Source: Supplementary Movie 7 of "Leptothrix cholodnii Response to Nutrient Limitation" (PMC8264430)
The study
Leptothrix cholodnii is a filamentous bacterium whose cells line up in chains inside a self-secreted sheath of extracellular polysaccharide. The authors grow strain SP-6 in microfluidic chambers, leave single nutrients out of a defined medium (MSVP), and film cell-chain growth and sheath formation.

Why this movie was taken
It is the phosphorus case in a series with one nutrient omitted per movie. Cells were grown in full MSVP for 2 days, then supplied with MSVP-P, made without the phosphate salts KH2PO4 and Na2HPO4. Single greyscale panel showing one chamber, about 100 × 100 µm and about 1.3 µm high, so cells grow in one plane. No fluorescent marker is described for this movie. The printed clock runs from 00:00 to 18:15, read as hours:minutes; with 220 frames this fits one frame every 5 min. The microscopes were held at 25 °C. The scale bar has no printed length.

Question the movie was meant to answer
How do SP-6 cells grow and how are they arranged over time when phosphorus is left out of the medium?

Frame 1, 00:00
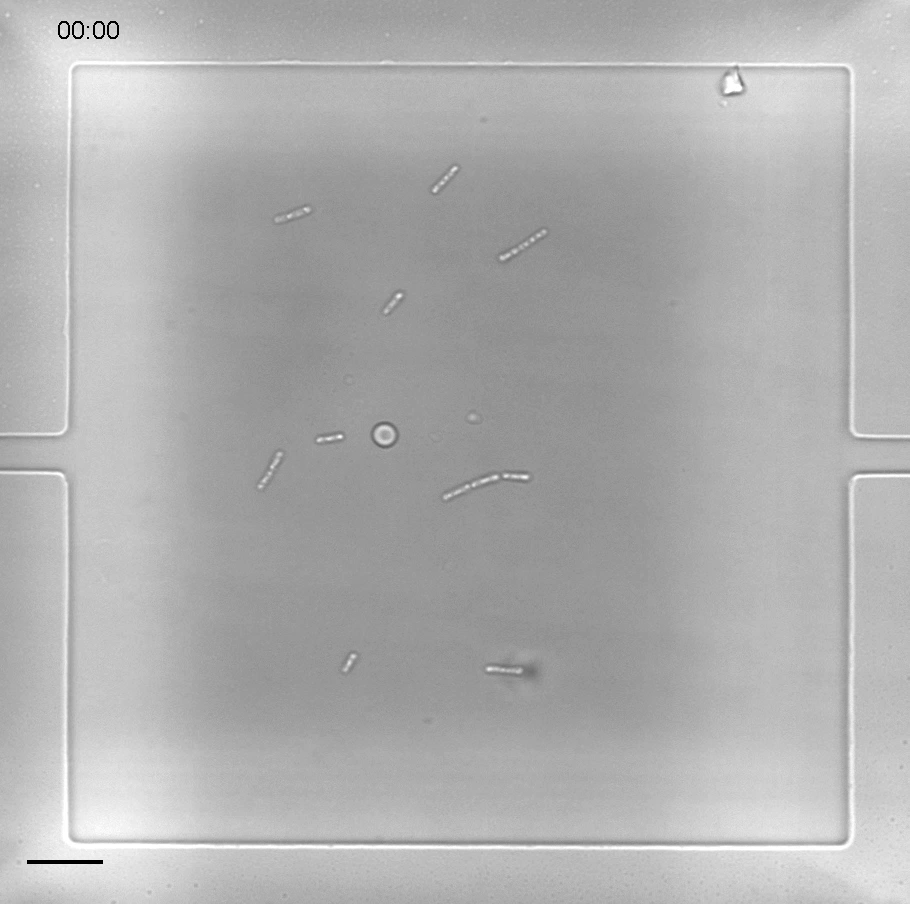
Leptothrix cholodnii SP-6 is a filamentous bacterium whose rod-shaped cells elongate, divide across their long axis and stay joined end to end, so that growth lengthens a chain. The cells also secrete polysaccharide fibrils that form a sheath around the chain, holding the cells in line and, in other work, helping ensheathed cells attach to surfaces (PMC5037351). The shallow chamber keeps this growth in one plane. Removing phosphate cuts the supply for nucleic acids, phospholipids and ATP, whereas the sheath polysaccharide is largely carbon. The movie therefore asks whether cells keep elongating and dividing without outside phosphorus, and whether they stay in chains.

At the start the population is sparse, with nine separate bodies: eight single cells or short chains, about 3–8 µm long by the chamber width, and one bent chain of roughly 11–12 µm made of two segments with a narrow gap between them. Bright granules dot the cells, probably storage bodies. Polyhydroxybutyrate and polyphosphate are both possible, but brightfield-type contrast cannot tell them apart. If some are polyphosphate, they and phosphorus recycled from RNA could support early growth after the two days in full medium. No sheath is resolved around any chain, though a thin, unlabelled one could be present. One frame cannot show whether these cells are growing.

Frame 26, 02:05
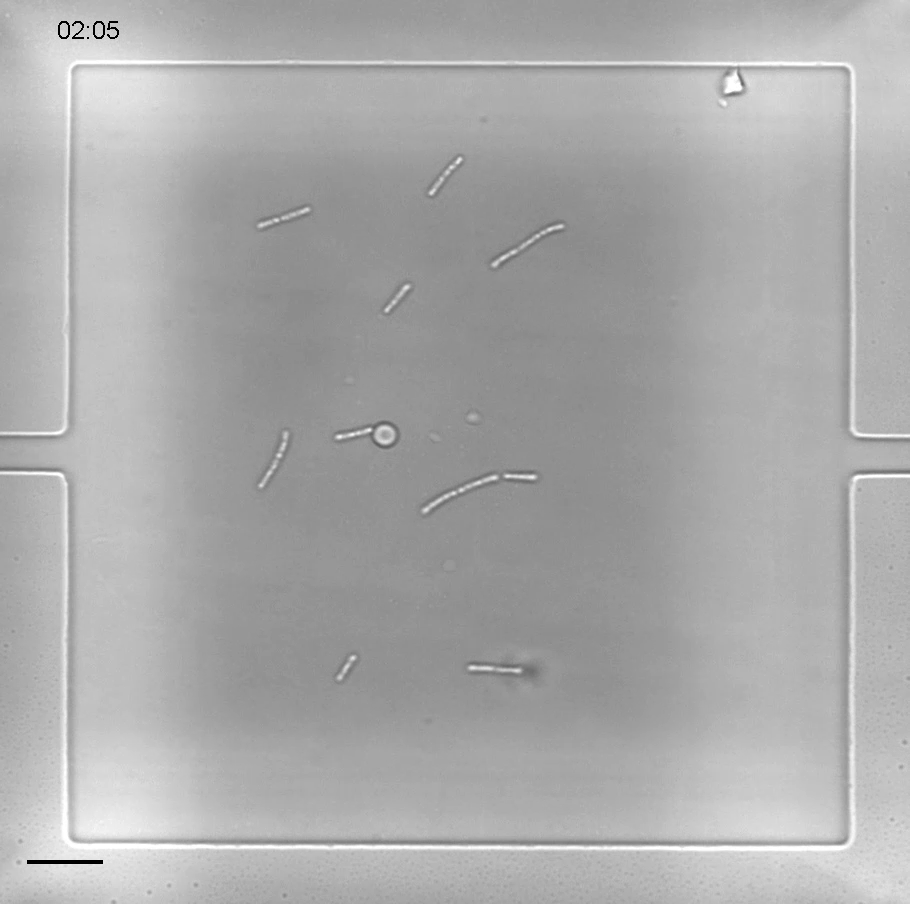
The cells are still growing after phosphate was withdrawn. All nine bodies (nine counting the bent chain) lengthen steadily, most about 1.4–1.5-fold in two hours, which corresponds to a doubling of length in roughly 3.5–4.5 h. In the companion movie in full medium, chains double about every 2.2 h, so these cells may already be growing more slowly, although different cells in another chamber are being compared. Wall and membrane synthesis nevertheless continues, probably on internal phosphorus such as polyphosphate or recycled RNA; in E. coli, nucleotides released from ribosomal RNA are thought to sustain low-level synthesis after phosphate removal (PMC9814008). Residual phosphate in the chamber is also possible. New septa are not clear enough to count divisions.

Several chains keep one end fixed while the other advances, which suggests anchoring near one pole, perhaps by secreted sheath fibrils, with growth pushing the free end outward. One short cell was not held this way: it shifted about 3.5 µm to the round structure within the first 10 min, too far for growth, so flow or motility probably moved it; it then stayed there as it lengthened.

No chain has broken up. The bent chain's two segments keep their narrow gap and alignment, consistent with an unseen sheath holding them.

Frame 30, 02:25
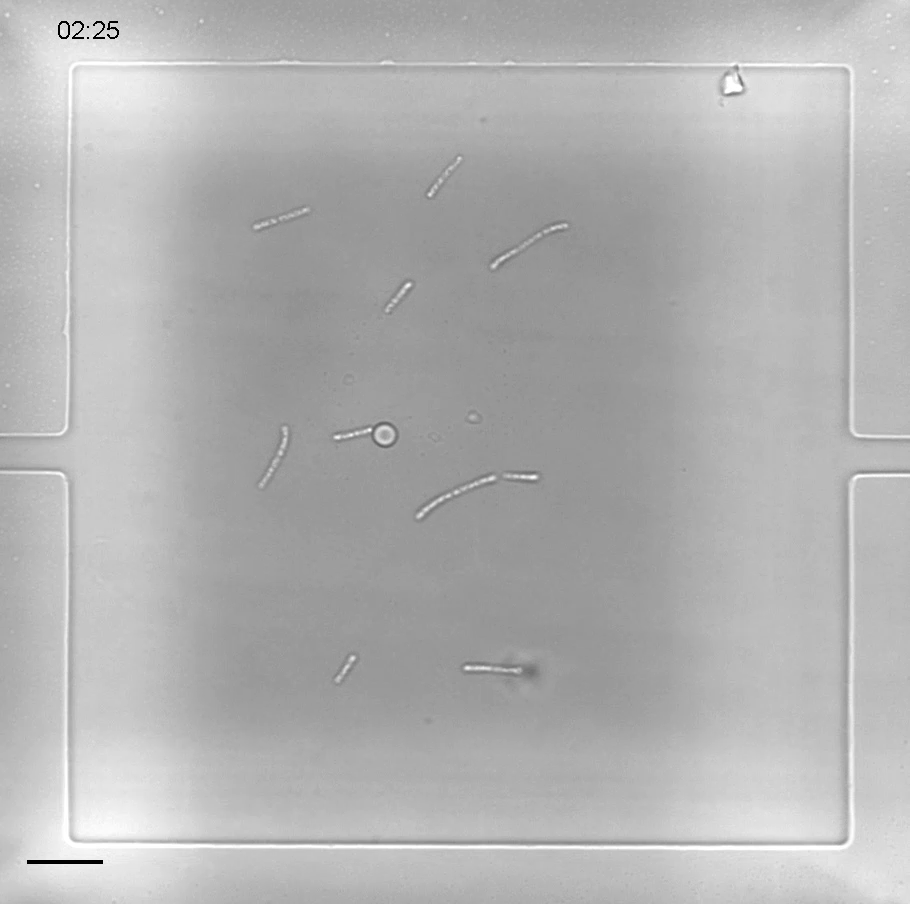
The cells keep elongating at about the earlier pace, so their growth has not visibly slowed since the movie began, though it remains slower than the roughly 2.2 h doubling in the companion full-medium movie. The longer bodies gain roughly 6–9% in 20 min, still in line with a length doubling of about 3–4 h. Internal phosphorus or residual phosphate therefore still seems sufficient for building new envelope, if not at the full-medium rate.

Growth remains one-sided in several bodies. The curved chain advances at its upper end while its lower end stays put, and the cell beside the dark patch extends only away from that patch. This supports holding near one pole, though an adhesive or sheath is not visible. In the two-segment chain, the long segment pushes its free end outward by about 1 µm, while the two segments stay aligned across their narrow gap.

No separation or clear new septum appears. The granules look finer and fainter at 02:25, but focus shifted in that frame, so this is not evidence that reserves are being consumed.

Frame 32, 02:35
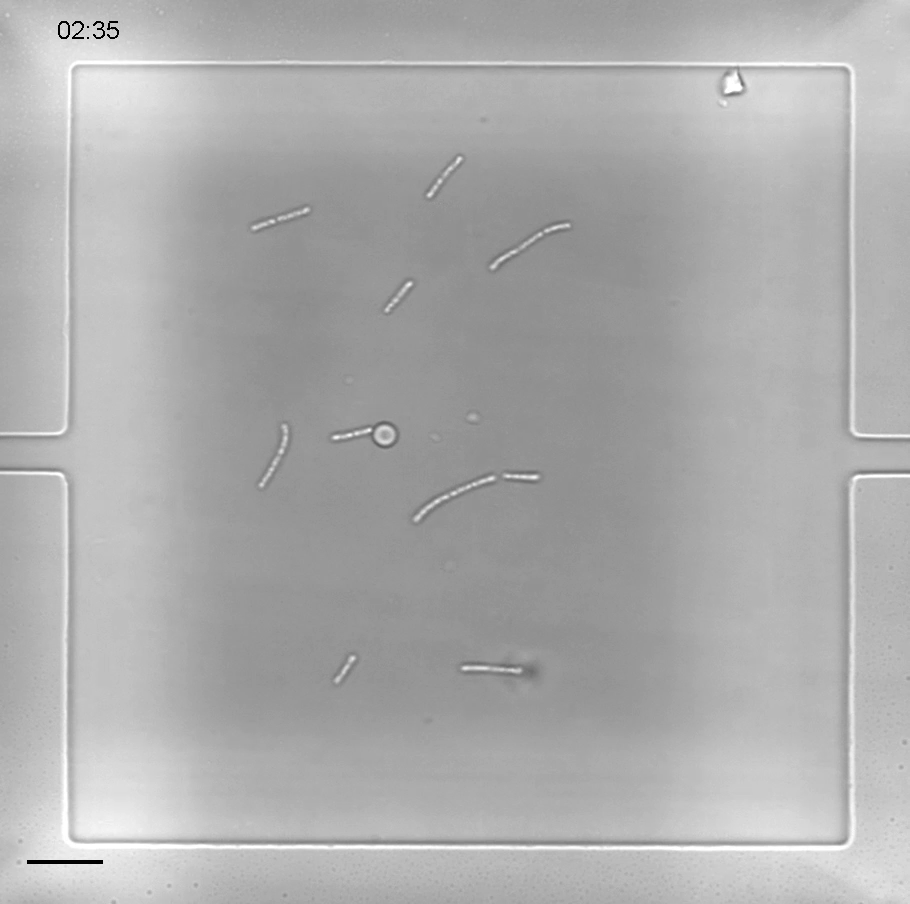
The cells are still elongating, and ten more minutes without supplied phosphate bring no visible slowdown. The long segment of the two-segment chain gains about 0.5 µm and the S-shaped chain slightly less, roughly 3–5% each. Within measurement error, this still fits a length doubling of 3–4 h. The shortest cells change too little to measure over this time, as expected if they also grow in proportion to their length.

Most of the extension still appears at one end. The long segment advances away from its partner, and the cell beside the dark patch lengthens away from the patch. Both segments keep their gap and alignment, so whatever holds them, probably an unresolved sheath, is not yielding measurably to growth.

The granules are distinct again now that focus has recovered, so their earlier fading was optical and reserves have not visibly run down. No chain has broken, and no new septum can be identified.

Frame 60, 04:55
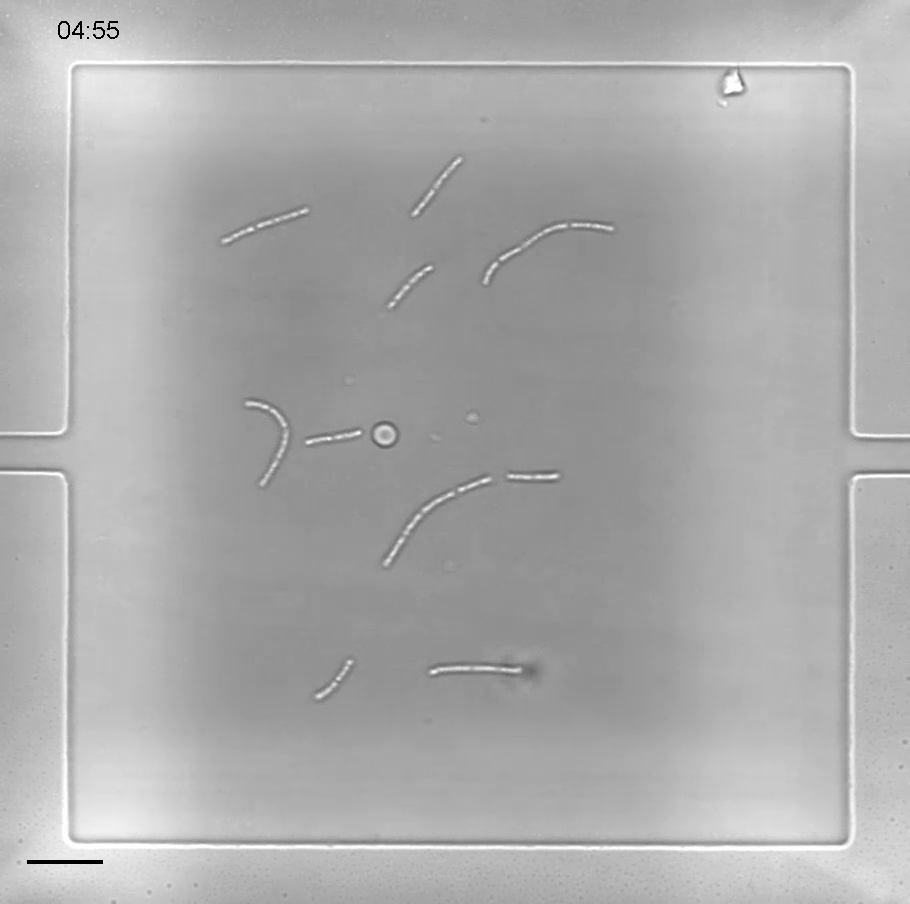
The cells are both lengthening and dividing after almost five hours without supplied phosphate. Bodies grew about 1.4–1.65-fold in 140 min, still a length doubling of roughly 3–4.5 h, so envelope synthesis shows no clear slowing. Narrow breaks in the bright cell interiors now mark probable septa in the S-shaped chain, the long segment and the upper-left chain; the daughters stay in line. Internal or residual phosphate therefore probably still supports division.

Growth is also reshaping the chains. The curved chain keeps its lower end in place while its free end turns into a hook, and the smallest body bends as it lengthens. Uneven drag or adhesion probably deflects the advancing ends.

The two-segment chain's gap, described earlier as unyielding, has roughly doubled to about 2 µm, yet its segments remain aligned, consistent with an empty stretch of unseen sheath between them. The cell beside the round structure has withdrawn about 1 µm while lengthening, so that contact was not a firm anchor.

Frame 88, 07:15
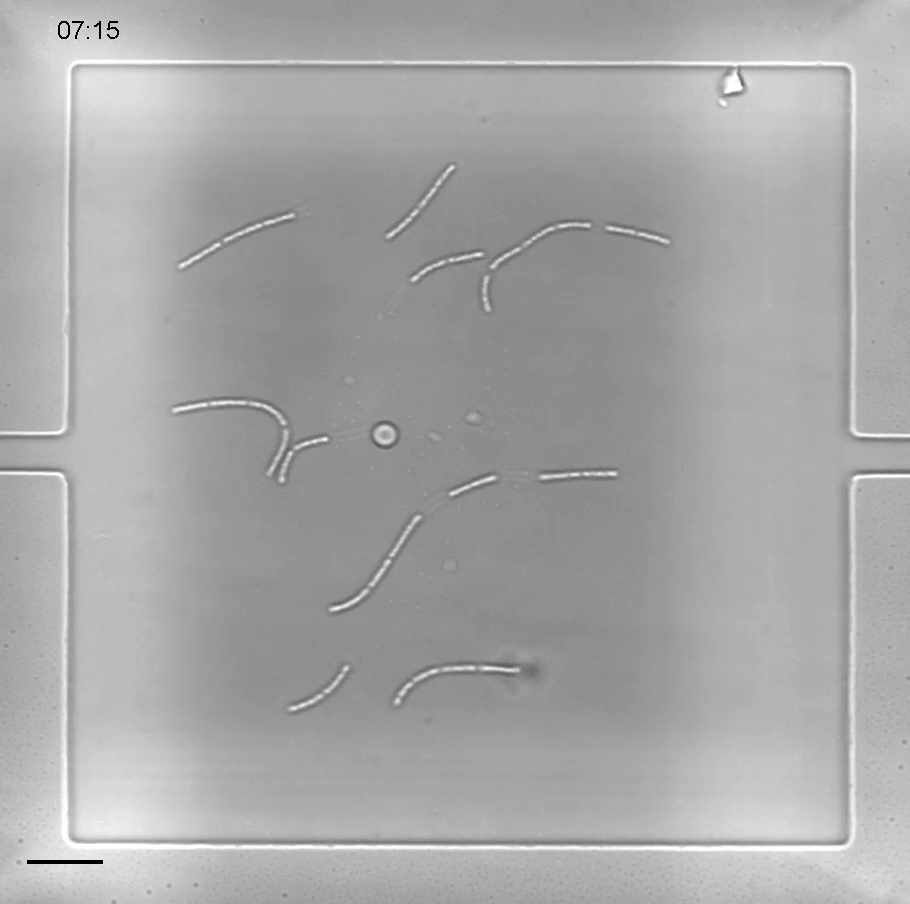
The cells keep growing, and several now slide away from tubes that they leave behind. Faint paired lines trail from the short chain approaching the S-shaped one, from the upper-left chain and from the cell beside the round structure, and span the gaps in the formerly two-segment chain. These are most likely empty sheath walls, the first direct support for the sheath inferred earlier.

The long segment has split at its probable septum, making three segments with gaps of about 5–6 µm, and the S-shaped chain has opened at two junctions. End-to-end contact is therefore lost while sheath probably preserves alignment. In the companion full-medium movie, chains are still unbroken at the same clock time, so this opening is not simply what longer chains do. The cell near the round structure withdrew about 4.5 µm, more than it lengthened, so growth alone cannot explain its shift; gliding or pushing by secreted sheath is possible. In a related species, L. ochracea, chains were reported leaving their sheath at 1–2 µm/min, much faster than here (PMC5037351). Its leading end met the curved chain and bent alongside it. That chain's supposedly fixed lower end has itself retreated 1–2 µm.

Bodies lengthened roughly 1.3–1.55-fold in 140 min, perhaps slightly slower than before, but growth has not stopped without supplied phosphate.

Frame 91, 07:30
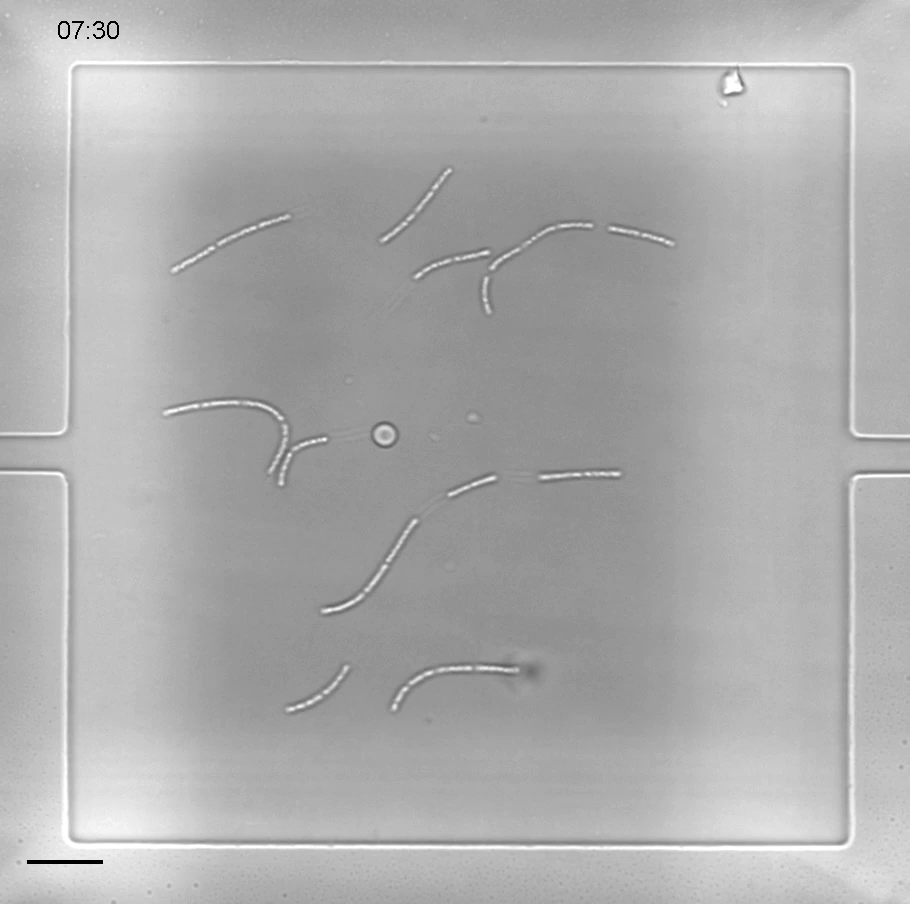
The cells keep sliding out of their probable sheaths while elongating slowly. In 15 min, the upper-left chain, the lower segment of the split chain and the smaller upper chain each advance about 1 µm at the leading end, while the trailing end follows by 0.5–0.7 µm. Elongation alone would not draw the trailing end forward, and the different directions argue against simple flow. Gliding or pushing by newly secreted sheath remain possible.

The split chain's lower gap widens by about 0.5 µm because the lower segment leaves its nearly stationary middle partner. Faint paired walls still span the gap, consistent with a sheath that stays in place as cells leave it. The walls look clearer now, but slight focus change may explain this.

The segment at the other end and the chain by the dark patch still extend mainly at one end, so holding differs among chains. Lengthening of roughly 2–4% is too close to measurement error to establish phosphate-limited slowing. No new separation is clear.

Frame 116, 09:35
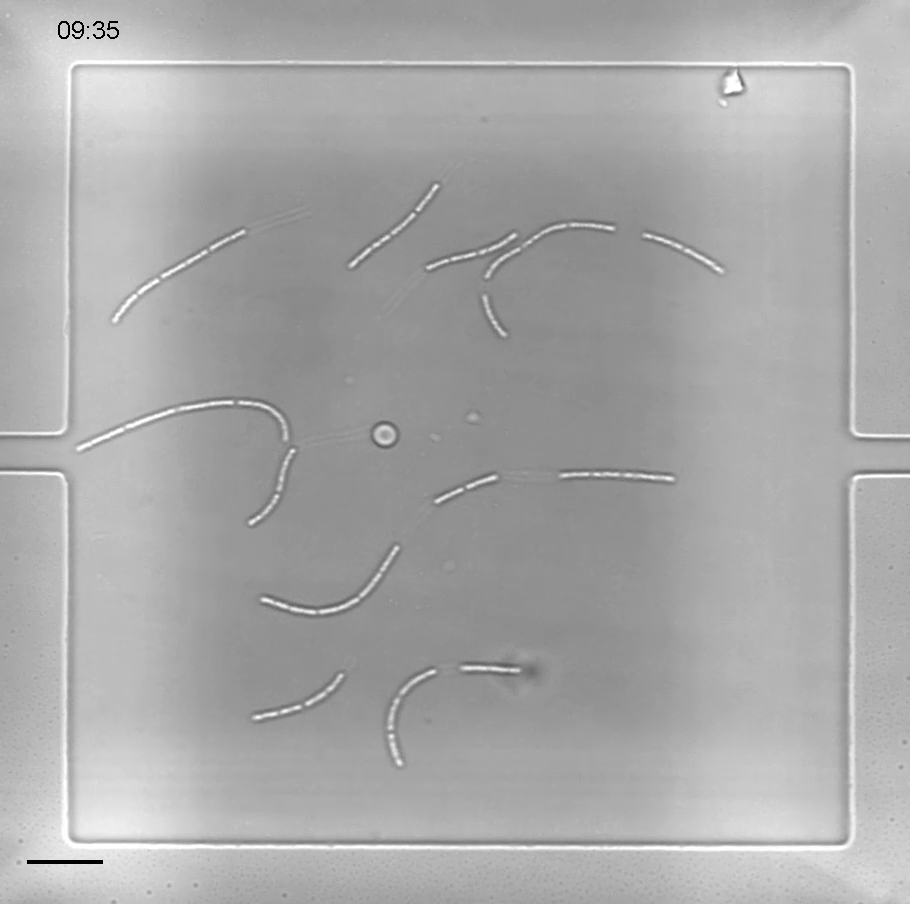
The cells keep growing and dividing while leaving lengthening stretches of probable empty sheath. The upper-left chain moves its trailing end about 6 µm, exposing paired walls, and gaps in the split chain reach about 7–8 µm. Its outer segment, which earlier extended mainly at one end, has now pulled its inner end away by about 2.5 µm, so any hold there was temporary.

The chain by the dark patch separates partway along, at a break that already looked like a division site; its gap is clear by 08:35. The outer part then jumps about 1.5–2 µm farther between 08:40 and 08:45 while the inner part stays at the patch, as if a hold had suddenly given way. Faint walls suggest sheath still links them. The curved chain and its neighbour slide past each other in opposite directions, arguing against both uniform flow and firm adhesion between them.

New breaks in several bodies suggest continuing septation. However, most bodies lengthen only about 1.2–1.4-fold in 125 min, a doubling time of roughly 4–8 h. This strengthens the case for slowing, perhaps as phosphorus reserves dwindle: in the companion full-medium movie, chains at the same clock times still double about every 2.2 h and stay unbroken.

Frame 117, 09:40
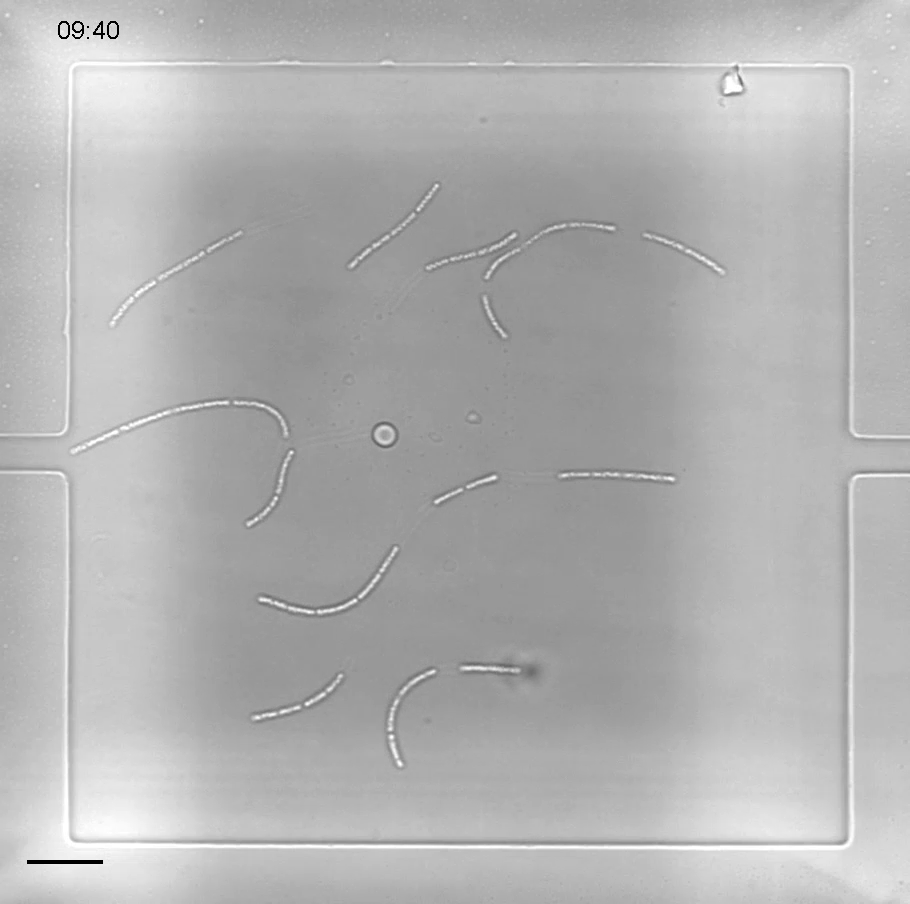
The cells mainly keep sliding along their axes over these five minutes, and no new separation or division is clear. The upper-left chain advances about 0.5–0.7 µm at its leading end while its trailing end follows by about 0.5 µm, leaving slightly more probable empty sheath behind. The curved chain moves about 1 µm at its leading end, which now reaches the mouth of the side channel, but no more than about 0.4 µm at the other. Its neighbour shifts by at most 0.2 µm, close to measurement error, so their contact is opening mainly because the curved chain slides along it rather than by a break within a chain. Gliding or pushing by sheath secretion would fit.

The cell at the dark patch and the middle segment of the split chain barely move, so sliding remains uneven among chains, which argues against uniform flow. Length gains are too small to test whether phosphorus shortage is slowing growth. The beadier cell interiors and fainter sheath walls come with a focus shift, so they do not show new granules or sheath loss.

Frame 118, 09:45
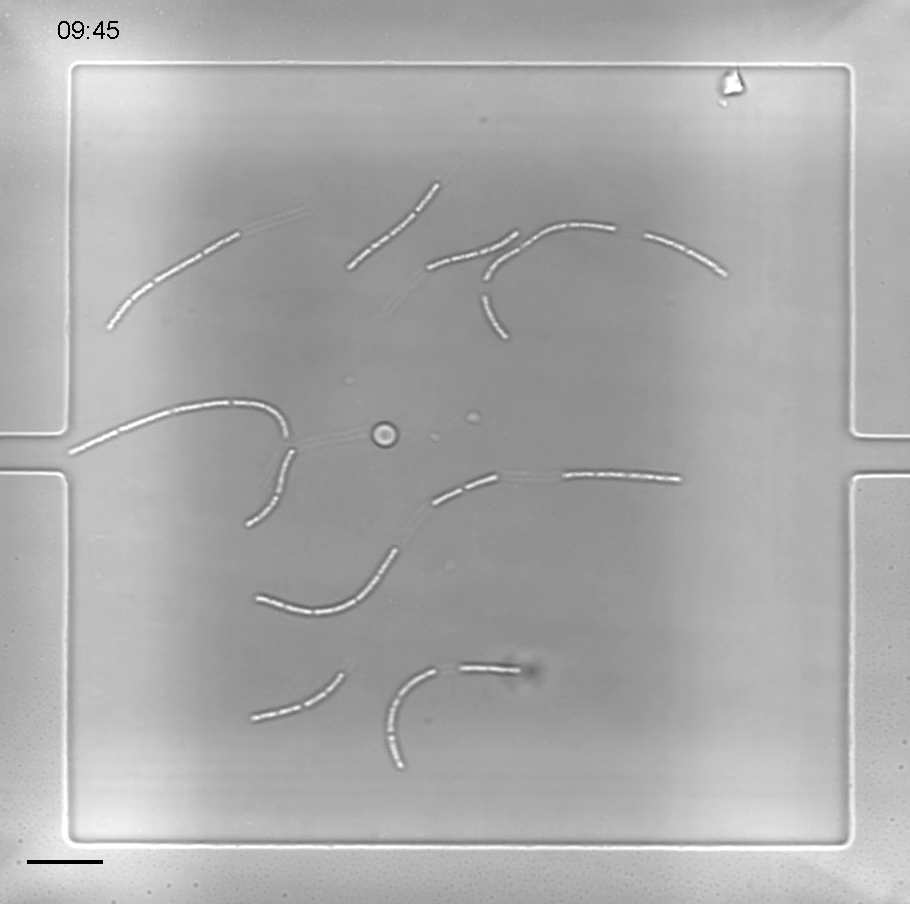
The cells continue to slide out of their sheaths, and no new separation or division is clear in these five minutes. The split chain's outer segment shows this best: both its ends move about 0.6 µm away from the middle segment with almost no change in length, so it is translocating as a unit rather than being extended by growth. The lower segment creeps about 0.4 µm the opposite way while the middle one stays nearly still, so the chain spreads in both directions, again against uniform flow. Gliding or pushing by newly secreted sheath both remain possible.

Paired walls now span both gaps in the split chain and the gap beside the dark patch more distinctly, and faint ones bridge the S-shaped chain's right-hand gap. This supports sheath persisting where cells have left. A refocus probably explains their sudden clarity and the sharper breaks between cells, so neither shows a burst of secretion or septation. Growth is too small to measure here.

